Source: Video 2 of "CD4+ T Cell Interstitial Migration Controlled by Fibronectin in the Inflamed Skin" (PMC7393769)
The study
The authors use intravital multiphoton microscopy of the ear dermis of anaesthetised mice to ask whether the matrix protein fibronectin matters for the movement of Th1 effector T cells. Mice receive ovalbumin-specific Th1 cells and are immunised in the ear with ovalbumin in complete Freund's adjuvant. pUR4, a peptide that blocks fibronectin matrix assembly, is injected into the ear skin before and after immunisation.

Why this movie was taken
It compares two sites in pUR4-treated skin, distal (left) and proximal (right) to the injection site, on day 3 after immunisation. Video 3 is the matching control-peptide (III-11C) movie. Green: transferred Th1 cells (Kaede); blue: second harmonic generation, reporting fibrillar collagen. For another figure, the paper identifies large bright structures in areas lacking collagen signal as hair follicles with autofluorescent hairs. Stacks of 60 µm were taken every minute, for about 30 min. Printed clocks end at 29:53 (left) and 25:35 (right). Scale bars 100 µm.

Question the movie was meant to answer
How are Th1 cells distributed, and how do they move, at each site?

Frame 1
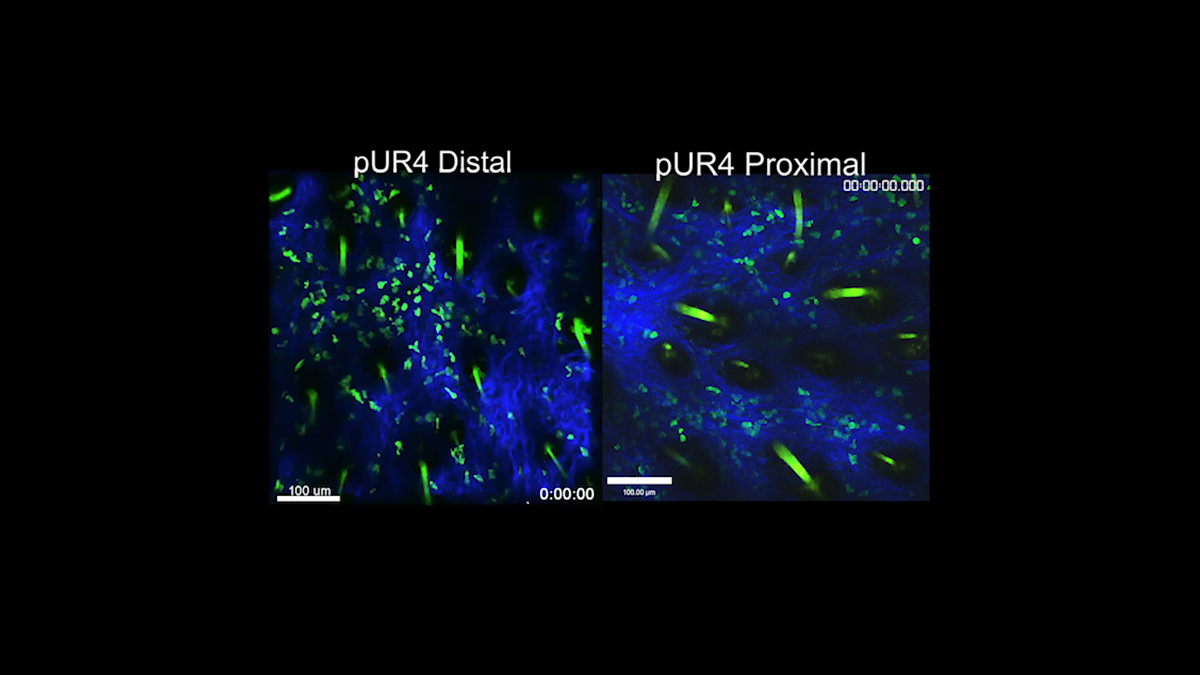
Th1 effector cells have left the blood and occupy inflamed ear dermis, where they must search the tissue for cells presenting ovalbumin and deliver cytokines such as IFN-γ. They crawl through a scaffold of fibrillar collagen, seen here by second harmonic generation, interlaced with fibronectin, which is unlabelled. In earlier work on inflamed skin, Th1 cells used αv integrins, which bind fibronectin, to migrate through the interstitium. pUR4 stops fibronectin from being assembled into fibrils, so the comparison asks whether cells near the injection site, where the block should be strongest, gather or move differently from cells farther away.

On day 3, Kaede-labelled Th1 cells have populated both sites. At the distal site many crowd into a broad patch between follicles, with fewer in the nearby collagen-rich area. At the proximal site they lie mainly in bands of collagen-bearing dermis between follicles, whose collagen-free interiors hold few cells; the bright rods are autofluorescent hairs. Collagen bundles still run through the proximal dermis and curve around follicles, so the fibrillar collagen network is present there, though this says nothing direct about fibronectin. Both sites contain rounded and elongated or irregular cells; the latter are probably polarised for crawling, but one frame cannot show movement.

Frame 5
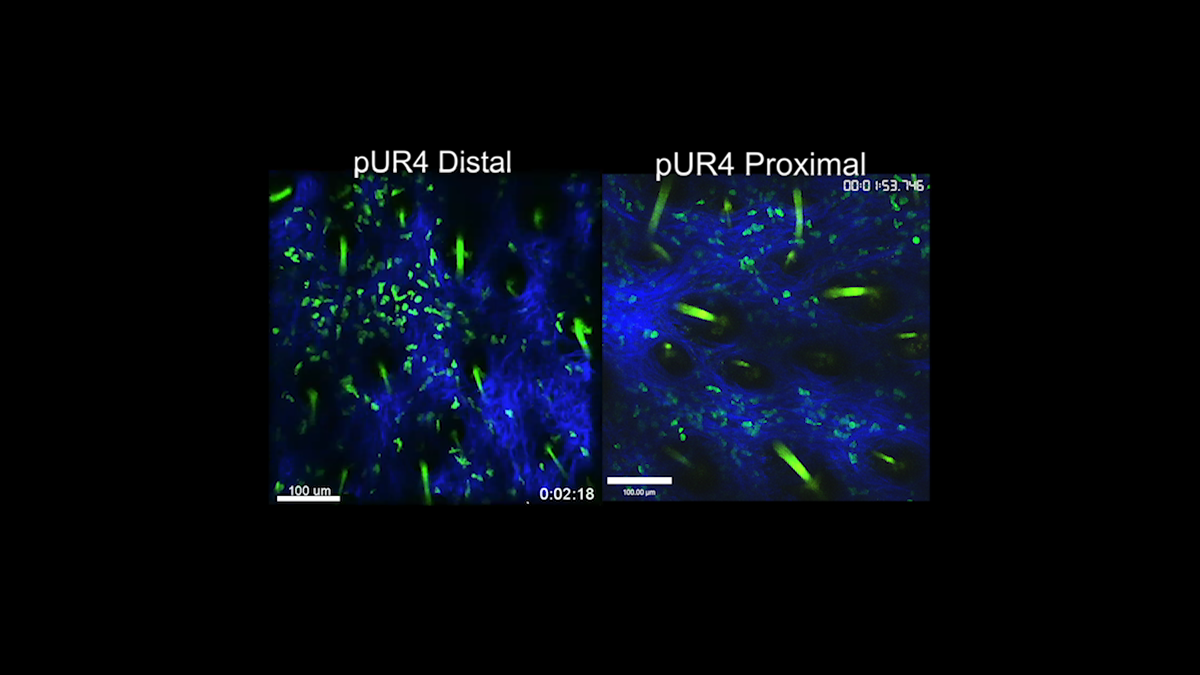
Some distal Th1 cells are actively crawling, while most proximal ones barely leave their places. Within the crowded distal patch, individual cells lengthen, bend and shift by up to about a cell length as the hairs stay fixed, so this is cell motility rather than tissue drift. One elongated cell below the patch turns and advances, becoming more compact, while other cells nearby hold position. Such shape cycles probably reflect actin-driven protrusion at the front and myosin contraction at the rear.

Proximal cells mostly keep their arrangement in the collagen bands, with small shape changes, but not all are passive. In the upper band one elongated cell folds in against a rounded neighbour, and at the far end of that band, by the edge of the field, a few cells stretch and shift. Weaker traction or guidance where fibronectin assembly is blocked would fit the quiet majority, but pausing on antigen-presenting cells or local differences in inflammation could look the same. The distal site has also had slightly longer to move (2:18 against 1:54). Neither population has visibly redistributed, so the difference is still provisional.

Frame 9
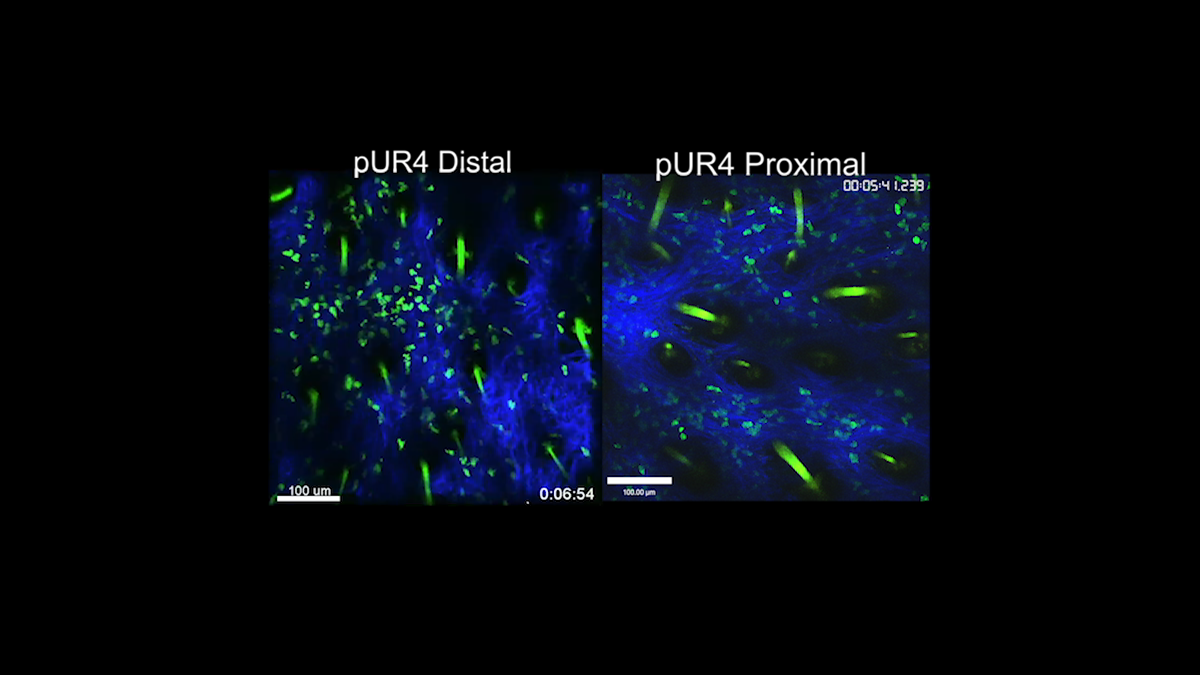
Distal Th1 cells keep crawling and remodelling their shape, and some in the crowded patch now meet. Within about a minute of the last view several cells at its centre draw into a tight, irregular cluster, which is still recognisable but already looser by 6:54, while elongated neighbours shorten and round up almost in place. The cells move in different directions and the patch persists, so this looks like local searching and contact rather than collective migration. The cluster may form around an antigen-presenting cell or a local chemokine source, but neither is labelled. Small Kaede-bright pieces appear around it; they could be shed or dying-cell fragments, or thin protrusions only partly resolved.

Most proximal cells again change outline more than position: over almost four minutes, a pair beside a lower follicle and many cells in the collagen bands remain recognisable in place. The exceptions lie in the upper band, where two neighbours draw together, and at its far end, where elongated cells fork, spread and change places by up to about a cell length. Crawling machinery therefore still works in at least some cells of this site. For the rest, reduced fibronectin-dependent traction fits, but antigen-induced arrest would too.

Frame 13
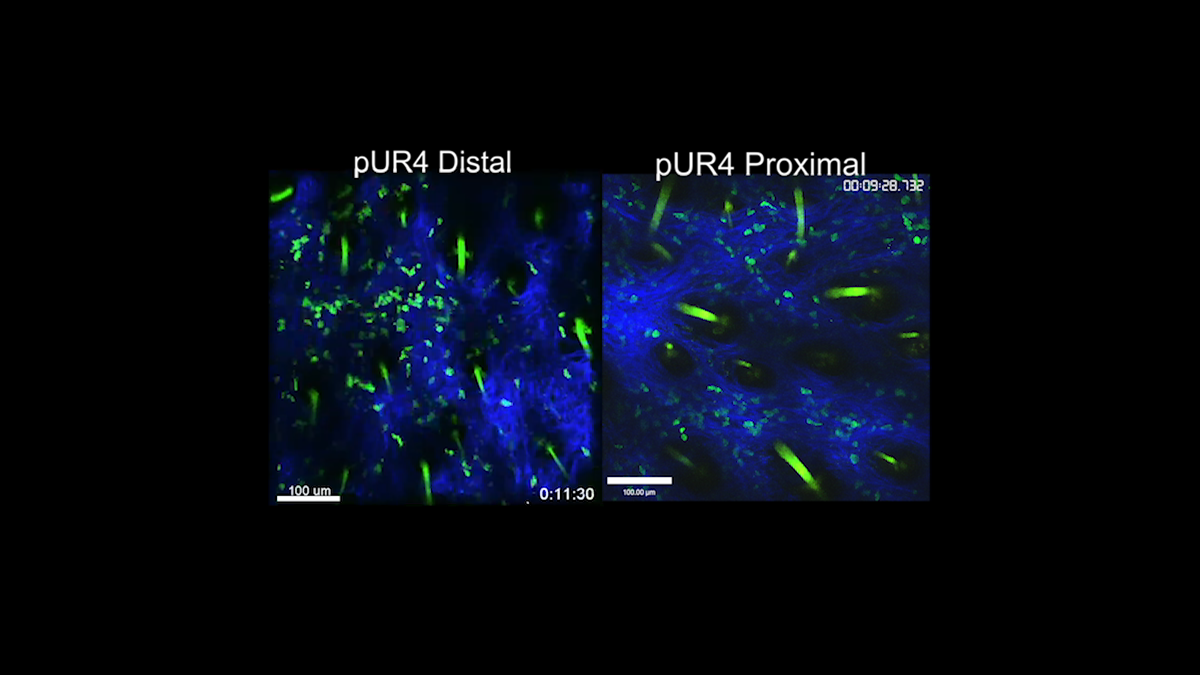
Distal Th1 cells keep making and rearranging contacts while they crawl. At the edge of the crowded area, a pair advances by about a cell length and meets a third cell that has hardly moved, so this clump forms by arrival. Just above the patch centre, a few cells line up into a curved chain, draw together within about a minute and then open into a V. The central cluster noted earlier loosens into an irregular row instead of staying compact, which suggests that at least some contacts last only minutes. Cells could be touching one another in passing or sharing an unlabelled antigen-presenting cell; stable arrest around one partner now looks less likely for these cells.

Most proximal cells, including the pair beside the lower follicle, still flex in place, and their confinement has now persisted for over nine minutes. At the far end of the upper band, however, several cells gather and one elongated cell crawls about 25 µm in under four minutes, roughly 7 µm per minute, while a cell in the middle of the same band stretches out and starts to advance. The site therefore holds a confined majority and a few true crawlers, so whatever limits movement does not act equally on all its cells.

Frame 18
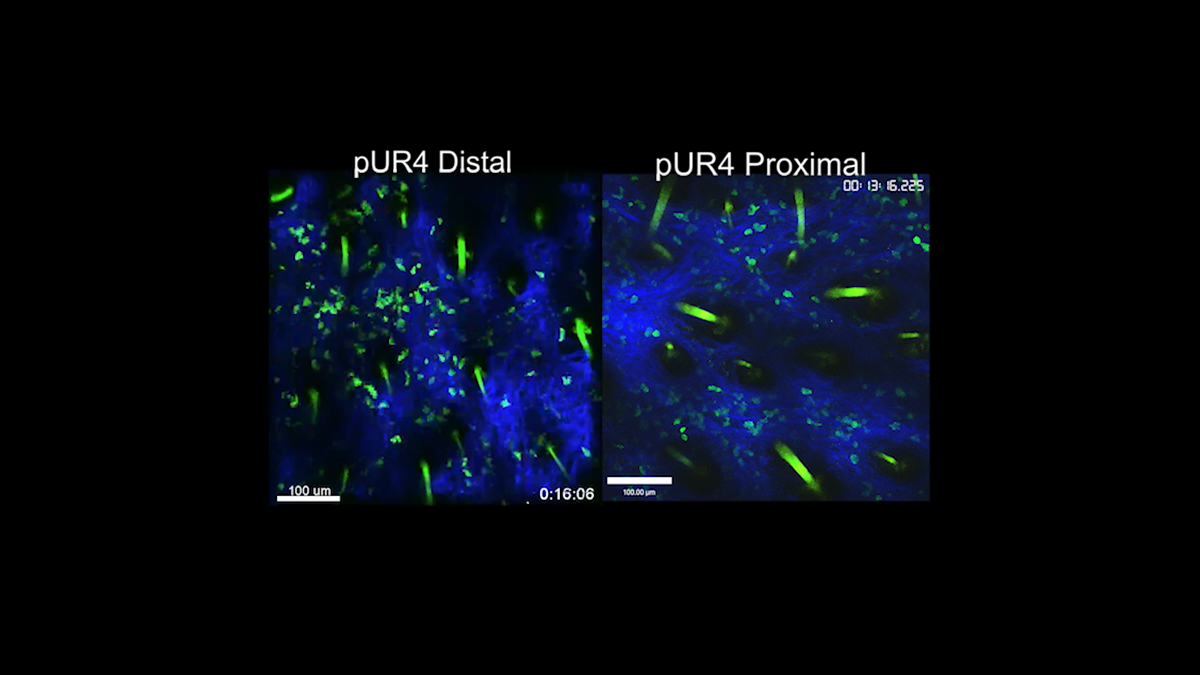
Distal Th1 cells are breaking contacts as well as making them, so membership of the crowded patch changes while the patch itself persists. The V-shaped chain splits within about two and a half minutes into two small groups that stay about a cell length apart, and an upper cluster beside a follicle loosens, leaving a rounded cell at its edge. Meanwhile, cells on the patch's collagen-rich side rearrange into a slanting chain as a neighbouring clump disperses. More cells also become visible lower in the collagen strip; they may have crawled in or moved up from another depth. This supports brief contacts among searching cells, although one large cell below the patch centre and a few rounded cells within it stay put, so some may be pausing or arrested.

Most proximal cells still flex almost in place, and the pair beside the lower follicle has hardly moved. At the far end of the upper band, though, the elongated crawler runs about 30 µm in under two minutes, until it overlaps a stationary rounded cell, and an elongated cell soon emerges on the other side; a dimmer neighbour travels about 40 µm over the interval, near 10 µm per minute. In the middle of the band the stretched cell crawls about 20 µm to a rounded neighbour. Fast crawling and sustained confinement thus coexist in one treated field, which could reflect uneven fibronectin block, local antigen arrest, or a different matrix at that edge.

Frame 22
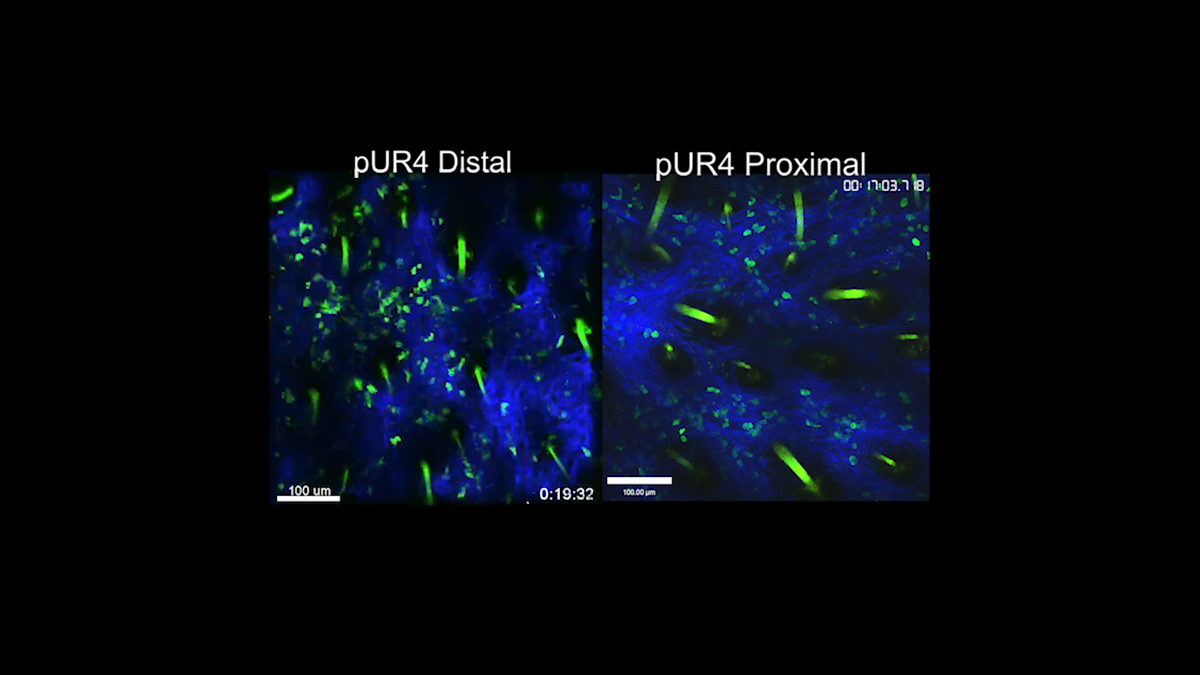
Distal Th1 cells go on exchanging neighbours, while most proximal cells remain confined even though they had slightly longer to move this time (3:47 against 3:26). Unequal sampling therefore cannot explain the contrast. In the crowded distal patch, joined cells separate into smaller groups and rounded single cells, most clearly along its upper edge. The slanting clump below the patch breaks into separate pieces over the interval. This again favours short contacts between crawling cells, but the large cell farther below still holds its place, so motility varies within one site.

Proximal cells keep nearly the same arrangement around the follicles. Small field-wide shifts carry cells and hairs together, so they are tissue movement, leaving only subtle changes in cell outline. Only at the far end of the upper band do cells still travel: one elongated cell leaves the field and another turns down into the band. Elsewhere, isolated cells are as confined as clustered ones, which hints at a local limit such as poor fibronectin-dependent traction. Unlabelled antigen-presenting cells could still hold them individually, and injection injury or poor local perfusion could also slow them.

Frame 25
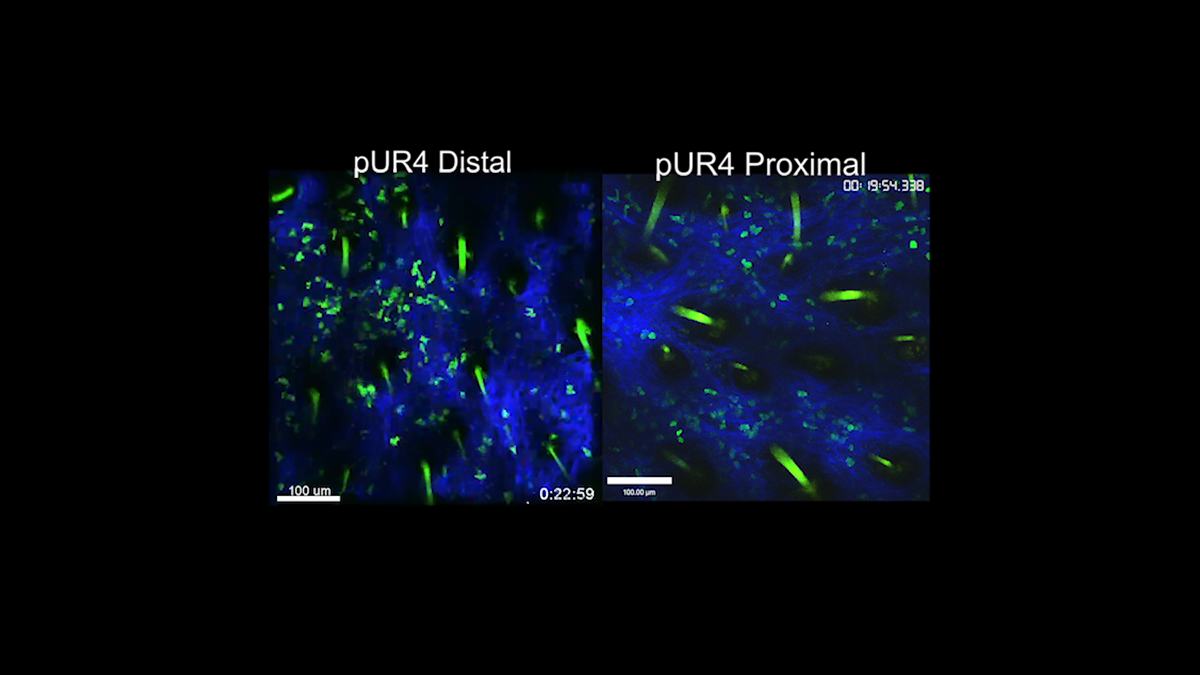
Distal Th1 cells are re-forming groups close to where earlier ones came apart, so the crowded patch behaves like a local meeting area that they leave and rejoin. Along its upper edge, cells that had separated link up within about two minutes, then open into a hooked chain by 22:59. Below the patch, the pieces of the broken slanting clump draw back into a compact, irregular cluster, while the large cell farther down still stays put. Repeated regrouping in the same places probably means that something local, such as an antigen-presenting cell or chemokine source, keeps drawing or retaining cells. Chance meetings in a crowded space remain possible, and some apparent contacts may be cells overlapping at different depths.

Most proximal cells, including the pair beside the lower follicle, still hold their arrangement over nearly three minutes; the common shift of about 5 µm with hairs and collagen is tissue drift. Near the far end of the upper band one cell still crawls about 15 µm past its neighbours, so crawling there has not stopped. The confined majority persists, but its cause is not revealed.

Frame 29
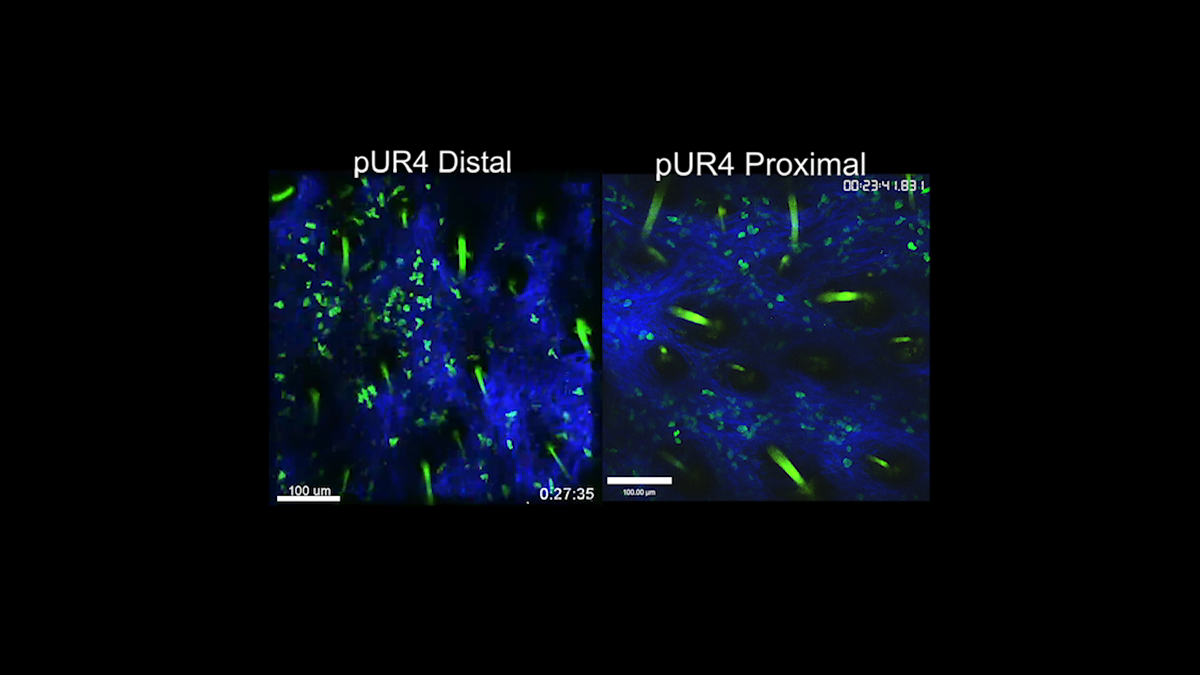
Distal Th1 cells differ in how long they stay together: some groups break up within minutes, while others hold their place. The hooked chain along the patch's upper edge folds into a narrow inverted V, stays linked for about three and a half minutes, then separates by 27:35 into a rounded cell, an elongated cell and a small clump, all still close by. Below the patch, the compact cluster opens into distinct lobes without dispersing, and the large cell farther down still has not moved away. Crawling cells therefore probably coexist with cells retained by antigen recognition, adhesion or local chemokine, none of which is labelled.

Most proximal cells, including the pair beside the lower follicle, keep their arrangement for nearly four more minutes, with only slight outline changes; the shifts they share with hairs are tissue drift. Toward the far end of the upper band one cell turns back and crawls about 20 µm, and another near the field edge lengthens. In other work on inflamed mouse ears, activated CD4 T cells often moved faster than 2 µm per minute, below which cells are taken as arrested (PMC5705559), so confinement of the rest for almost 24 minutes is marked. Poor fibronectin-dependent traction fits; a control-peptide comparison can test injection effects, but separating antigen arrest would need labelled antigen-presenting cells.

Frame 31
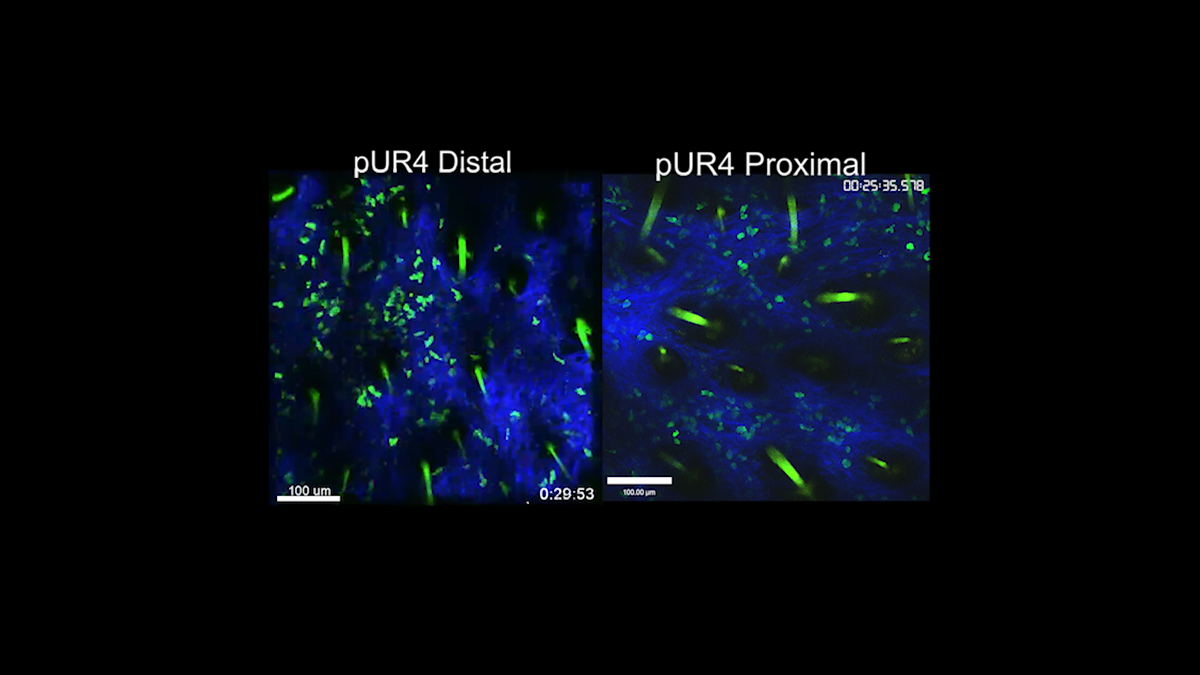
Distal Th1 cells are still searching and changing partners at the end of the recording. On the collagen-rich side of the patch, a V-shaped cell crawls nearly 20 µm in just over two minutes, about 8 µm per minute, and joins the lower edge of the central cluster, while a separate cell below it stretches out and stays apart. Farther along the collagen, a compact clump comes apart, and one of its cells appears to advance about a cell length toward the patch while elongating, as expected of a polarised crawling cell. The clump below the patch persists and a few rounded cells in its centre have held their places, so freely moving and retained cells still coexist.

Most proximal cells, including the pair beside the lower follicle, hold their places through 25:35; the pair has moved only about 2 µm relative to the tissue since the start. At the far end of the upper band one irregular cell nevertheless crawls about 20 µm in under two minutes. Both populations therefore keep their overall distribution, the distal one while many of its cells move, the proximal one largely through immobility. Fibrillar collagen alone evidently does not ensure motility, and treated skin does not abolish it everywhere. Local loss of fibronectin fibrils is a plausible cause, but neither fibronectin nor antigen-presenting cells are labelled, so this movie alone cannot separate poor traction from antigen arrest.

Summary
Th1 effector cells that have entered inflamed dermis must crawl through collagen and unlabelled fibronectin to find cells presenting ovalbumin. At the distal site many Kaede-labelled cells did so throughout. They shifted by up to about a cell length by 2:18, drew into a tight central cluster between 2:18 and 6:54, and exchanged neighbours from 11:30 to 19:32. Groups re-formed near earlier ones at 22:59, and some came apart again by 27:35 and 29:53. The crowded patch persisted while its membership changed locally; a clump and a large cell below it, and a few rounded cells within it, held their places. At the proximal site most cells in the collagen bands kept the same arrangement from 0:00 to 25:35, and a pair beside a lower follicle moved only about 2 µm relative to the tissue, which itself drifted about 12 µm. A minority at the far end of the upper band crawled, some at 7 to 10 µm per minute or faster (9:28 to 13:16, 25:35). Fibrillar collagen alone is therefore not enough to ensure motility. Loss of fibronectin-dependent traction or guidance is plausible, but was not observed directly.

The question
Distribution: distal Th1 cells concentrate in a broad patch between follicles, with scattered cells elsewhere; proximal cells lie mainly in collagen-bearing bands and few occupy follicle interiors. Both patterns are clear at the start and recognisable at the end. Automatic counts are broadly similar (about 125 distal, 100 proximal per frame, depending on brightness), so these two fields alone do not show extra accumulation near the injection.

Movement: the contrast is clear. In approximate automatic tracks, 44% of distal but 15% of proximal tracks averaged over 2 µm per minute, and only 8% of proximal tracks outside the active end of the upper band did. In the control-peptide movie (Video 3) the two sites matched, at 54% proximal and 56% distal, so injection alone does not explain the slowing in these fields. This supports an effect of pUR4, but each condition is one field. The movie cannot tell poor traction from antigen arrest: the paper's Video 6 follows one T cell in pUR4-treated skin staying with a CD11c-positive cell for 53 minutes and its caption reports prolonged contacts, so both may contribute. Replicate sites are needed.

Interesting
1. Distal cells regroup where earlier groups came apart (19:32 to 22:59). A local antigen-presenting cell or chemokine source may retain or recall them, or crowding may produce chance meetings. Moderately sure of the regrouping, unsure of the cause. Photoconvert Kaede in the patch to follow exit and return, with CD11c-reporter cells to show partners.

2. Moving and retained distal cells coexist: 44% of distal tracks never moved more than 10 µm within about six minutes, and the large cell below the patch stays within about a cell length from 6:54 to 29:53. That cell changes from elongated to compact, so it is probably alive rather than static debris. Retained cells may be recognising antigen, or be adherent. Fairly sure of the difference. Test with a calcium reporter, a death marker and MHC II blockade.

3. One proximal field holds both confined cells and fast crawlers, the latter concentrated at the far end of the upper band. The block may be uneven, antigen-presenting cells may be absent there, or the matrix may differ. Sure of the pattern, unsure of the cause, and less sure that subtle flexing elsewhere is active. Image fibronectin and CD11c-positive cells alongside the Th1 cells, map speed against distance from the injection, and add αv blockade and antigen-nonspecific Th1 cells.

